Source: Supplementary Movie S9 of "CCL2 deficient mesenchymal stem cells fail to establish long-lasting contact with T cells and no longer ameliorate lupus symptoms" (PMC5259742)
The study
The authors ask how mesenchymal stem cells (MSCs) act on T cells in lupus, using lupus-prone MRL.Fas lpr mice and time-lapse imaging of the two cell types in culture.

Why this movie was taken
It belongs to the contact experiment, in which MSCs and T cells are mixed in one dish so that they start close together. MSCs are from Balb/c mouse bone marrow and, as we read the text, were treated with siRNA against the chemokine CCL2; the file has no treatment label, and the citing sentence also mentions CXCL12 knockdown. Control MSCs are in other movies. MSCs carry the dye CMTMR (red); T cells from MRL.Fas lpr spleen carry CFSE (green). Single panel: phase contrast overlaid with both colours, 10x objective. Green lines are superimposed cell tracks from Imaris software. One image every 2 min for 6 h, after 1 h of preincubation; the printed clock runs from 0 to 6 h. Scale bar 70 µm.

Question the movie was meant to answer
How do T cells move around and contact these MSCs, how often, and for how long?

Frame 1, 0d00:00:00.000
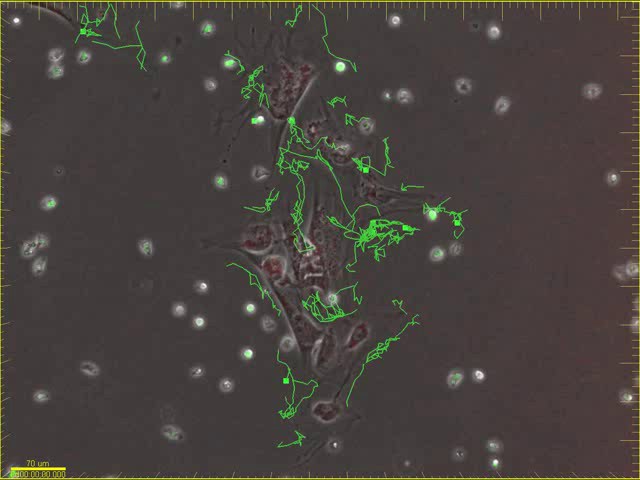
The system is a two-cell culture in which mesenchymal stem cells (MSCs), adherent stromal cells from marrow, share a dish with small, motile T cells from lupus-prone mice. MRL.Fas lpr T cells lack working Fas, so cells that should die by apoptosis accumulate. In other work, cytokine-stimulated mouse MSCs restrain T cells through nitric oxide, a short-range signal [PMC4020773], and human MSCs use CCL2 to attract mouse T cells [PMC7077055]. If CCL2 is silenced here, the test is whether T cells that start nearby still find MSCs and stay with them.

After an hour together, the MSCs form a loose, attached island, with the edge of another MSC entering at the far upper left. Some are spread with long processes; others, mostly lower in the island, are more compact. Their CMTMR is granular, probably held partly in vesicles. Most T cells lie singly on bare substrate, with only about six or seven on or beside MSCs, so there is no massed recruitment yet. Round and irregular T-cell shapes suggest mixed motility, and CFSE varies from bright to barely detectable.

The tracks are already drawn, so they preview later paths rather than past movement. Their clustering around the MSCs may reflect which cells were chosen for tracking, and overlap alone cannot prove contact.

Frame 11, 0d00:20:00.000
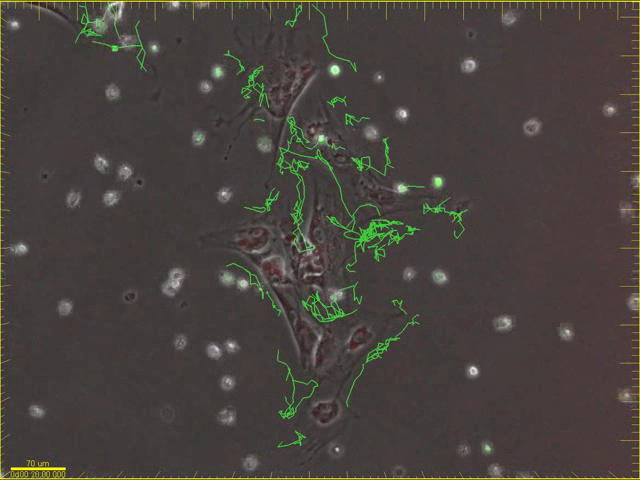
T cells are crawling actively and sampling the MSC island, without massing on it. On open substrate they advance, turn and change shape in different directions, some by roughly 100 µm (about 5 µm/min), while attached debris stays put, so flow cannot explain this. Other work attributes such crawling to actin-driven protrusion and actomyosin contraction. T cells also meet each other: three to the left of the island touch, separate and regroup, and a CFSE-labelled pair approaches its lower-left flank.

Contacts with MSCs vary. One T cell stays over the right-hand of the two upper MSCs, creeping about 30 µm along it, and another remains beside the central MSCs, suggesting adhesion that lasts many minutes. A brighter T cell lingers at a right-hand process for about 10 minutes, then moves off, while another now lies against that process. If CCL2 is silenced, nearby T cells evidently can still reach MSCs, by chance or by other cues such as CXCL12. Without controls, reduced recruitment cannot be judged.

CFSE is already weakening in most T cells, far too fast for dilution by division, so it is probably bleaching.

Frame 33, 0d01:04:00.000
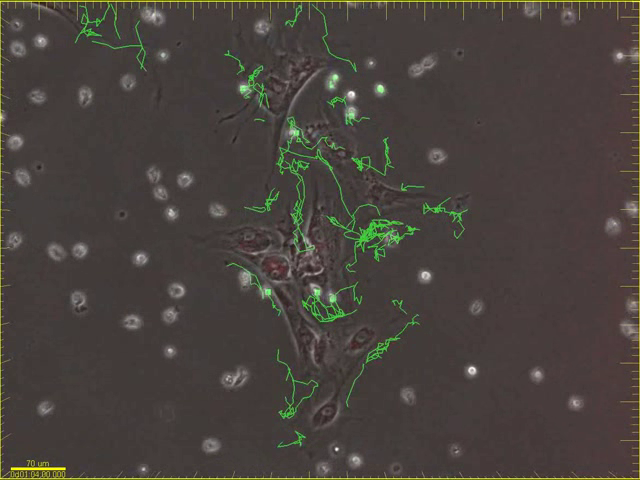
T cells around the island split into slow stayers and passing visitors, and still no crowd builds. The T cell on the upper-right MSC creeps only about 35 µm net in 44 minutes, crossing to the base of the neighbouring upper MSC's tail by about 0:44, while a CFSE-bright T cell on open substrate covers about 140 µm toward the upper MSCs. Adhesion to the MSC surfaces probably slows the first; the second could be following a cue or simply moving persistently. No track follows its path, which strengthens the suspicion that tracked cells were selected. A round CFSE-bright T cell just off the upper MSC's right edge has hardly moved since the start, and another joins it by 0:54, so standing still need not mean being held by an MSC.

Another T cell reaches the upper MSC's left edge by about 42 minutes and remains there. On the lower-left flank, one of the approaching pair stays while the other wanders off; the T cell on the right-hand process leaves by about 34 minutes. Two now sit together below the central MSCs. Farther away, T cells keep meeting and separating briefly.

The lowest MSC has elongated, so the stromal cells are probably still spreading. Most T cells have lost visible CFSE since about 0:30, and CMTMR has fallen too, so both dyes are probably bleaching.

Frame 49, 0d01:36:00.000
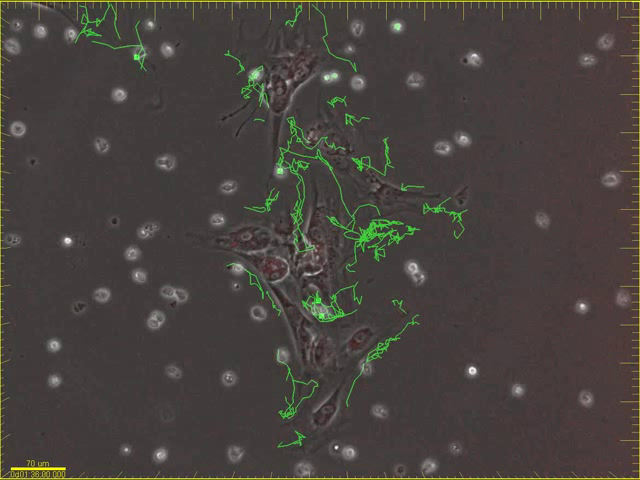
T-cell turnover at the MSCs continues, with long stays and departures side by side and no crowd. The two T cells below the central MSCs are still there after 32 minutes and now sit close together, so T-cell contacts may help hold them. The slow T cell on the upper MSC moves about 50 µm along its tail, so it is probably crawling on the MSC rather than being anchored.

One T cell leaves the lower-left flank by about 90 minutes, its track ending near departure; tracks may therefore cover mainly contact periods. New visitors reach the lower MSCs. The untracked CFSE-bright cell that seemed to be approaching turns and travels about 80 µm away, favouring persistent wandering over attraction.

On open substrate, one T cell becomes lumpy after touching a neighbour, possibly Fas-independent death. CMTMR in the MSCs now holds steady after its early fall, so most of any bleaching happened in the first hour.

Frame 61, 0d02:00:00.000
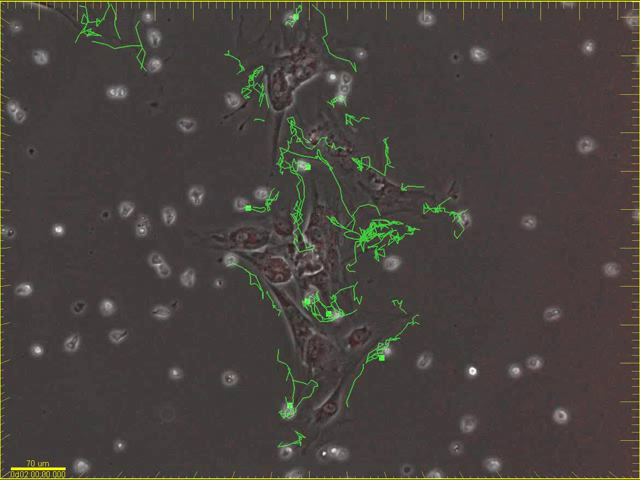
T cells at the MSCs now behave as individuals: some are held locally while others come and go. The pair below the central MSCs separates by about 1:44, yet both cells stay beneath the same MSCs, which weakens my suggestion that T-cell contact holds them there. On the left flank, a wandering T cell touches the settled one at about 1:48–1:52, then returns to open substrate without dislodging it. Local adhesion to the MSC surface is the likelier anchor, though its molecules are not shown.

Even long stays end. The slow T cell that had kept to the upper MSCs since the start steps off the upper MSC's tail at about 1:48–1:54, moving some 30 µm into the gap above the central MSCs. The T cell that reached the upper MSC's left edge by 42 minutes crawls away by about 1:56, after more than an hour; its track stops near departure, again suggesting that tracks cover contact periods. Newcomers replace them: one lingers beside the lower-right MSC, and another crawls about 75 µm down the lower-left edge and settles beside the lowest MSC by about 1:58.

The lumpy T cell hardly moves while its neighbours roam, consistent with death or arrest.

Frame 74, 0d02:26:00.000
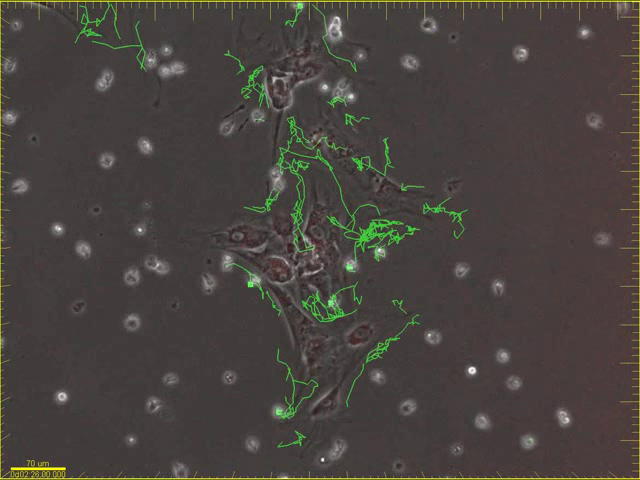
T-cell contacts around the MSCs keep turning over, with no sign of a crowd. The slow T cell stays in the gap between the upper and central MSCs until about 2:14, then crawls back onto the upper MSC's tail by about 2:22, where it appears to meet a T cell crawling up from the left. It can thus let go of an MSC and find it again within half an hour. Below the central MSCs one of the two long-stayers leaves its spot by about 2:12 and one remains, while another T cell settles against their right edge. The visitor beside the lower-right MSC leaves soon after 2:00; the one beside the lowest MSC stays throughout.

On the left flank a newcomer touches the settled T cell, and one of them then follows the MSC border, probably guided by surface adhesion. The upper MSC's nuclear lobe draws up and gains a bright rim, so this MSC is contracting rather than spreading.

The lumpy T cell shrinks and breaks down to a small bright remnant by 2:26, strongly supporting death, though not its route. On open substrate two T-cell doublets hold for the full 26 minutes, so T-cell contacts are not always brief as I suggested; adhesion or recent division could explain them.

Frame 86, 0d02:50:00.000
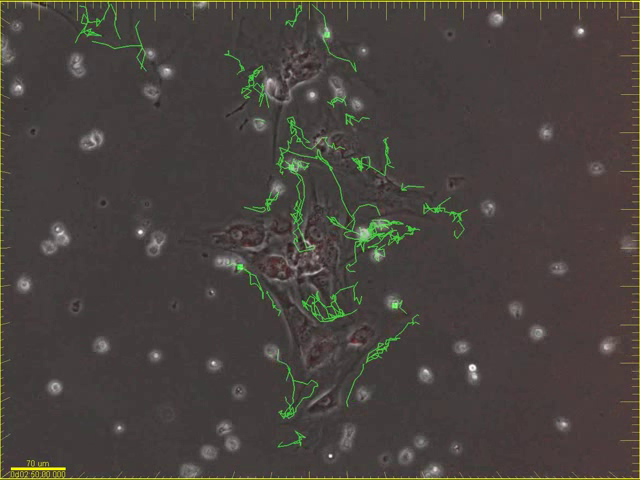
T cells are using the MSC edges as paths as well as resting places, and contacts still dissolve about as fast as they form. On the left flank, the border-following T cell crawls down the MSC edge until about 2:38, then reverses and is back beside the settled cell by 2:50. A reversal along the same edge fits guidance by adhesion better than a steady pull toward one source. T cells also travel along the lower-left and lower-right edges and are at or just off the MSCs by 2:50.

The pocket below the central MSCs empties by about 2:42, ending its long occupancy, while T cells gather at those MSCs' right edge, so the favoured sites shift. The pair on the upper MSC's tail separates, one staying and one moving inward. A visitor to the upper MSC's left edge lets go after about 12 minutes.

On open substrate, two separate T cells converge and join by 2:50, showing that adhesion alone can make doublets without division.

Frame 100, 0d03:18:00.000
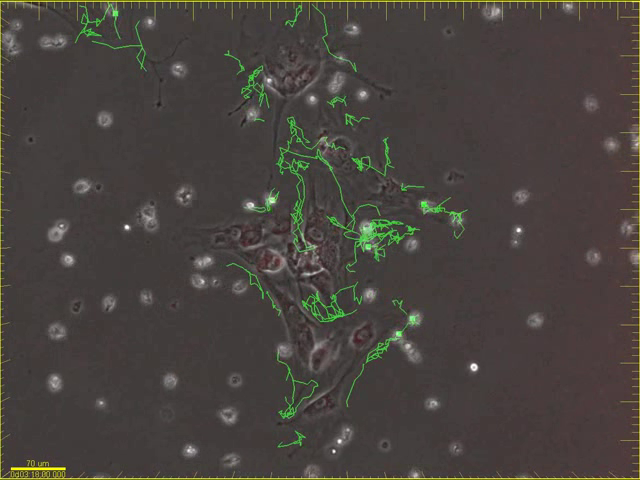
T cells still treat the MSCs as adhesive places to pause and paths to follow, and contact sites shift without a crowd forming. The T cell on the upper MSC's tail crawls about 50 µm down it by about 3:04 and settles beside the neighbour below; both remain at 3:18. At least one T cell stays against the central MSCs' right edge throughout, while new visitors occupy the right-hand process and lower-right edge.

On the left flank, the two T cells separate slightly, then regroup just off the border. Two others touch on open substrate at about 3:04, part, and move toward this flank at roughly 5 µm/min; with so few cells, chance or a residual cue could explain it. The lower-left T cell stays at the MSC edge without an active track marker, so I overstated that tracks mark contact periods.

The upper MSC's contracted lobe flattens again, and the cell broadens and sends out a new process to its right by 3:18. One open-substrate doublet drifts together while another separates, so T-cell adhesion varies.

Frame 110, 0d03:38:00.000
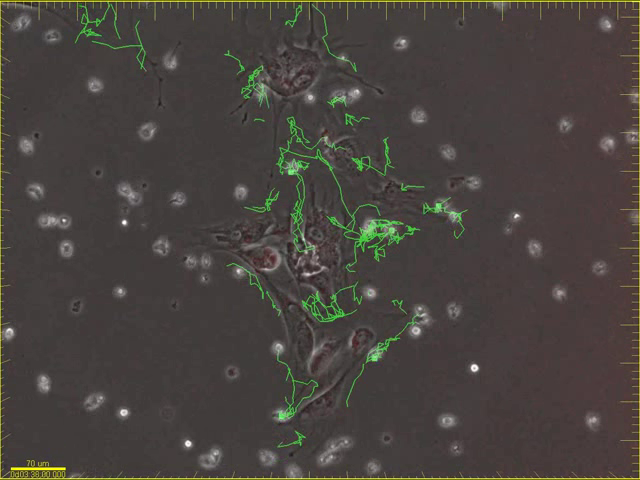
T cells keep exchanging partners and routes while the MSCs hold only a few at a time, and still no crowd forms. The pair on the upper MSC's tail separates by about 3:28. One cell crawls back up, some 45 µm, and pauses between the upper and central MSCs, while the other shifts just off the tail. This second reversal along an MSC border again suits adhesive guidance better than a steady pull toward one source.

At the right-hand process one T cell stays throughout, its companion leaves within minutes, and another T cell that had lain below reaches it by 3:38. A T cell at the lower-right edge crawls about 40 µm inward along it, as others linger near the tip, and T cells still hold the central MSCs' right edge.

Two T cells also dawdle for roughly 10 minutes beside a dark body beyond the right-hand process. It lay at that process's tip in the first hour and is probably a shed piece of MSC or debris, so pausing is not unique to intact MSCs. Off the lower-left edge, a round T cell that has hardly moved since the start has dimmed to a small, dark body by 3:38, a second probable death.

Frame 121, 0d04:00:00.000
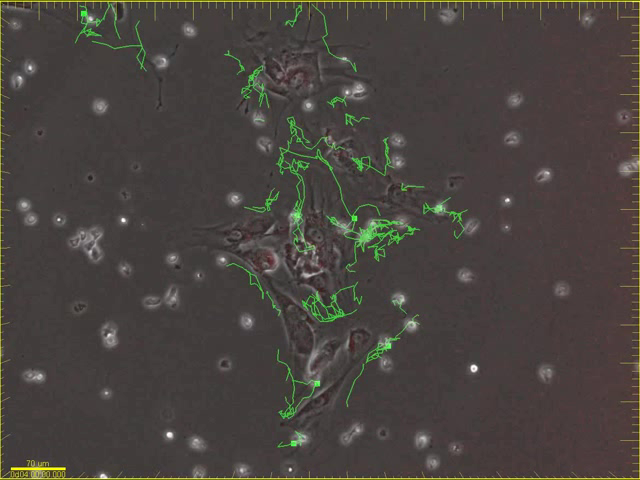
T cells keep crawling back and forth over the MSCs, letting go as readily as they arrive, and no crowd builds. The cell paused between the upper and central MSCs crawls about 65 µm down to the central MSCs (near 3 µm/min), about 30 µm inward of the upper MSC's tail that had been climbed before. That tail is thinning and shortening, so the T cell follows a different MSC surface rather than retracing its path. Another travels up from the lowest MSC's tip. Such movements strengthen the case for adhesive guidance over attraction to one source.

The lower-left T cell leaves its edge by about 3:52 and crawls onto open substrate, ending a stay of more than two hours, and one at the upper MSC's left edge leaves by 4:00. At the right-hand process one T cell persists, and T cells still occupy the central MSCs' right edge.

T cells also cluster with each other. Off the left flank, four gather by about 3:46, then disperse; one, probably the earlier border cell, returns to the MSC. Farther left a doublet grows into a larger clump, so T-cell adhesion can build groups without MSCs. Recent activation could promote this, but no activation marker is shown.

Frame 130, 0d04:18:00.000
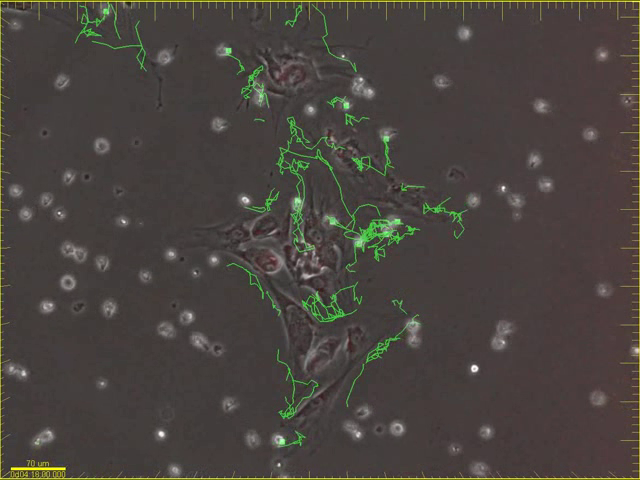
T cells are loosening contacts with each other as well as with the MSCs, while a few stay at favoured sites and no crowd builds. Far left of the island, the clump of T cells sheds a member from about 4:08 and leaves a doublet beside a rounded single cell by 4:16. A second doublet below it separates by about 4:06. The clump was therefore a transient meeting held by weak adhesion, which weakens my suggestion of activation-driven grouping.

On the MSCs, the T cell that persisted on the right-hand process crawls to its end and is just beyond it by 4:18. The one near the lowest MSC moves off its left side and appears to reach open substrate by about 4:12. Another follows the lower-right edge outward and ends among the T cells at the tip, again consistent with adhesive guidance.

T cells still hold the central MSCs' right edge, and one settles against the upper MSC's left edge. With CCL2 presumably silenced, local retention remains possible, though brief for many visitors.

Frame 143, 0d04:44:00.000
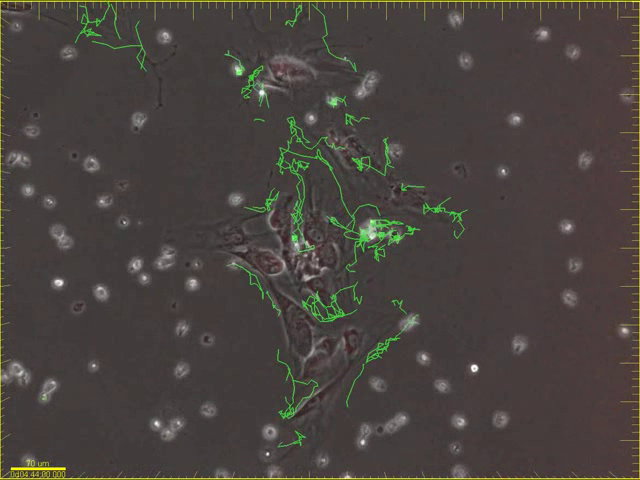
T cells are still split between retained cells and travellers at the MSCs, and the few retained cells hold mostly where they have before. The T cell that had come down from the gap crawls about 55 µm farther onto the central MSCs (about 2 µm/min), and a tracked T cell creeps closer to the upper MSC's left edge, where another remains. Several T cells persist at the central MSCs' right edge; one just to their left appears to join them around 4:30, so T-cell contact may add to MSC adhesion there. On the left flank, T cells meet just off the border at about 4:32; by 4:40 one lies flattened against the MSC while others stay outside.

The upper MSC draws its spread sheet into a thicker oval by 4:44, concentrating its CMTMR and leaving fine processes outside, yet the resident T cell keeps its place at the left edge.

Far to the left, the doublet left by the clump holds for all 26 minutes, so I was too broad in calling its adhesion weak. Its rounded neighbour barely moves, then becomes compact and bright by 4:44, possibly early death. Below, T cells build another small group without MSCs.

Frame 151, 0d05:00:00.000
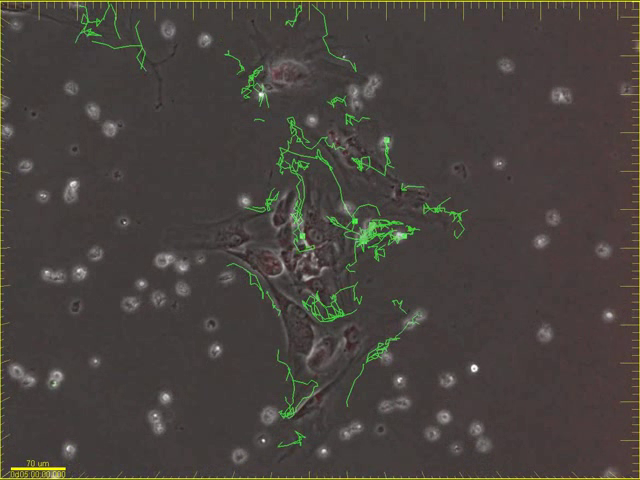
T-cell retention is loosening at a favoured site, still without leading to a crowd. The T cells packed against the central MSCs' right edge spread apart from about 4:50. By 5:00 one is nearer the MSCs and another lies about 40 µm outward, so the grouping was temporary even where T cells return often. The T cell that came down from the gap advances some 20 µm over the central MSCs, then backs up, again like local exploration. One visitor leaves the upper MSC's left edge by about 4:50, while another reaches the upper-right MSC's outer process.

T cells off the left flank link into a chain by 4:50, split within minutes and regroup. Farther left, the lasting doublet crawls some 55 µm as a unit over the interval, brushing a small, stationary T cell at about 4:54 on the way, so cell–cell adhesion can survive migration. The compact, bright T cell I suspected of early death re-spreads by 4:46, so it was probably only rounding transiently.

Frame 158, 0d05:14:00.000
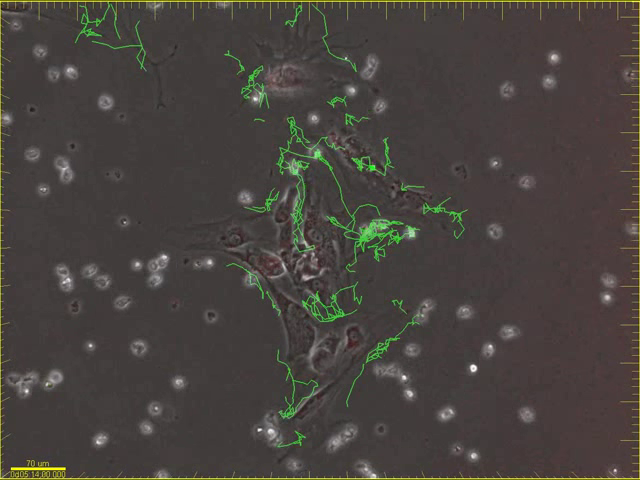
T cells on the MSCs switch from lingering to fast crawling. The cell that had explored the central MSCs reverses again and travels about 90 µm back up its old route, while another leaves these MSCs' right edge and crawls a similar distance upward. By 5:14 both lie about 35–40 µm apart in the gap between the upper and central MSCs. At 6–7 µm/min they match cells on open substrate, so I was too general in suggesting that MSC adhesion slows T cells. Shared adhesive paths could explain the convergence, though a local cue remains possible.

The visitor at the upper-right MSC's outer process moves about 40 µm onto the cell body. Between 5:10 and 5:14 it spreads thin and its bright halo disappears, so it is probably flattened against the MSC or sliding beneath it, the closest contact seen so far. The image cannot tell which.

Exchange continues elsewhere. On the left flank, one T cell drifts outward to attached debris while another crosses roughly 100 µm of open substrate and reaches the border. T cells still hold the upper MSC's left edge and the central MSCs' right edge.

Far left, a T-cell doublet drifts about 30 µm as a unit. No crowd forms.

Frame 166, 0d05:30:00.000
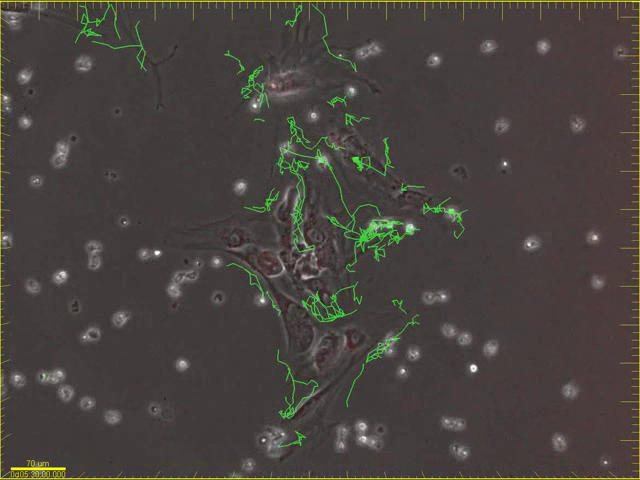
T cells in the gap between the upper and central MSCs go from fast crawling to local searching. The two that converged there shift only about 15 and 25 µm net over 16 minutes and end farther apart, about 50 µm, without pairing. That fits separate pauses on a shared adhesive area better than attraction to each other, although a weak local cue cannot be excluded.

The T cell that thinned out on the upper-right MSC does not round up again. Its track marker stays within the MSC body, so it probably remains spread on or under that cell.

MSC contacts renew elsewhere: one T cell crosses about 60 µm of open substrate to reach the right-hand process by about 5:28, and another reaches the lower-right edge. On the left flank, a T cell drifts just off the border and then presses against it farther down. T cells still hold the upper MSC's left edge and the central MSCs' right edge, with no crowd.

Off the left flank, a T-cell group loosens and re-forms as a chain. One small member stays behind, compact and nearly motionless from about 5:20; it may be dying, but rounding can reverse. Farther left, T cells separate and a new doublet forms.

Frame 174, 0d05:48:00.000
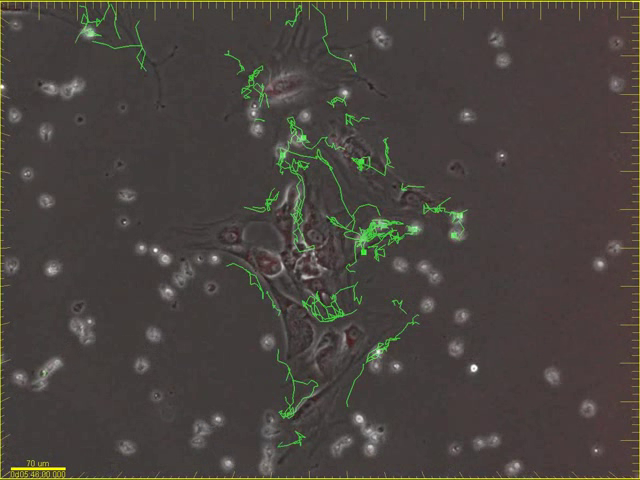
T cells in the gap between the upper and central MSCs do meet after all: the two that had stayed apart come within about 20 µm by 5:38–5:40, then separate to roughly 30 µm by 5:46. My reading of separate pauses was premature, but such a short encounter still fits local searching on shared adhesive ground better than lasting attraction.

Recruitment of single cells continues. One T cell crawls about 75 µm (near 4 µm/min) to just below the upper MSC's left edge, beside the resident there, and another settles on the far upper-left MSC's process from about 5:38. A second T cell lies at the right-hand process's tip by 5:46. The cell pressed against the left flank lets go at about 5:36 and crawls down just outside the border, staying within about 30 µm of it. No crowd forms.

Off the left flank, the compact cell I suspected of dying remains almost motionless but intact, and motile T cells line up on both sides of it by 5:44. Farther left, a CFSE-labelled T cell holds its place while partners rearrange around it, so T-cell adhesion still forms groups without MSCs.

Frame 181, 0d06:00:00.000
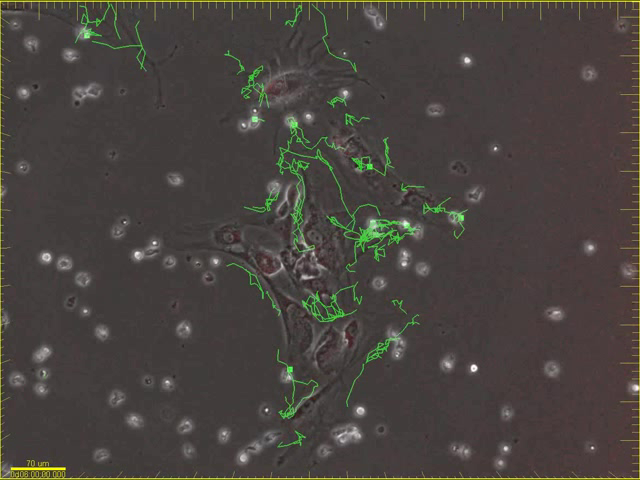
The T cells end the movie as they have behaved throughout: they explore the MSCs individually and swap places, without massing. The two that met in the gap part decisively. One crawls about 20 µm up to just beneath the upper MSC, while the other, untracked by the end, goes some 45 µm down to the top of the central MSCs, so their meeting was transient.

The T cell that had let go of the left flank reattaches at the lower-left MSC edge by about 5:52 and then follows it down. A track marker appears at 5:54, though the cell was untracked while just off the border, again suggesting that tracking favours contact periods. One T cell still occupies the right-hand process, and others the upper MSC's left edge and the central MSCs' right edge. Far left, a T-cell clump breaks up by 5:56, but the CFSE-labelled cell keeps its place and the compact cell off the left flank stays intact.

Over six hours, contacts lasted from minutes to more than two hours. About 11 to 13 T cells now lie on or beside MSCs, against six or seven at the start, but T cells on bare substrate have also about doubled, so the rise needs no special recruitment. If CCL2 is silenced, contact evidently persists, probably through wandering and local adhesion; whether it is reduced requires the controls.

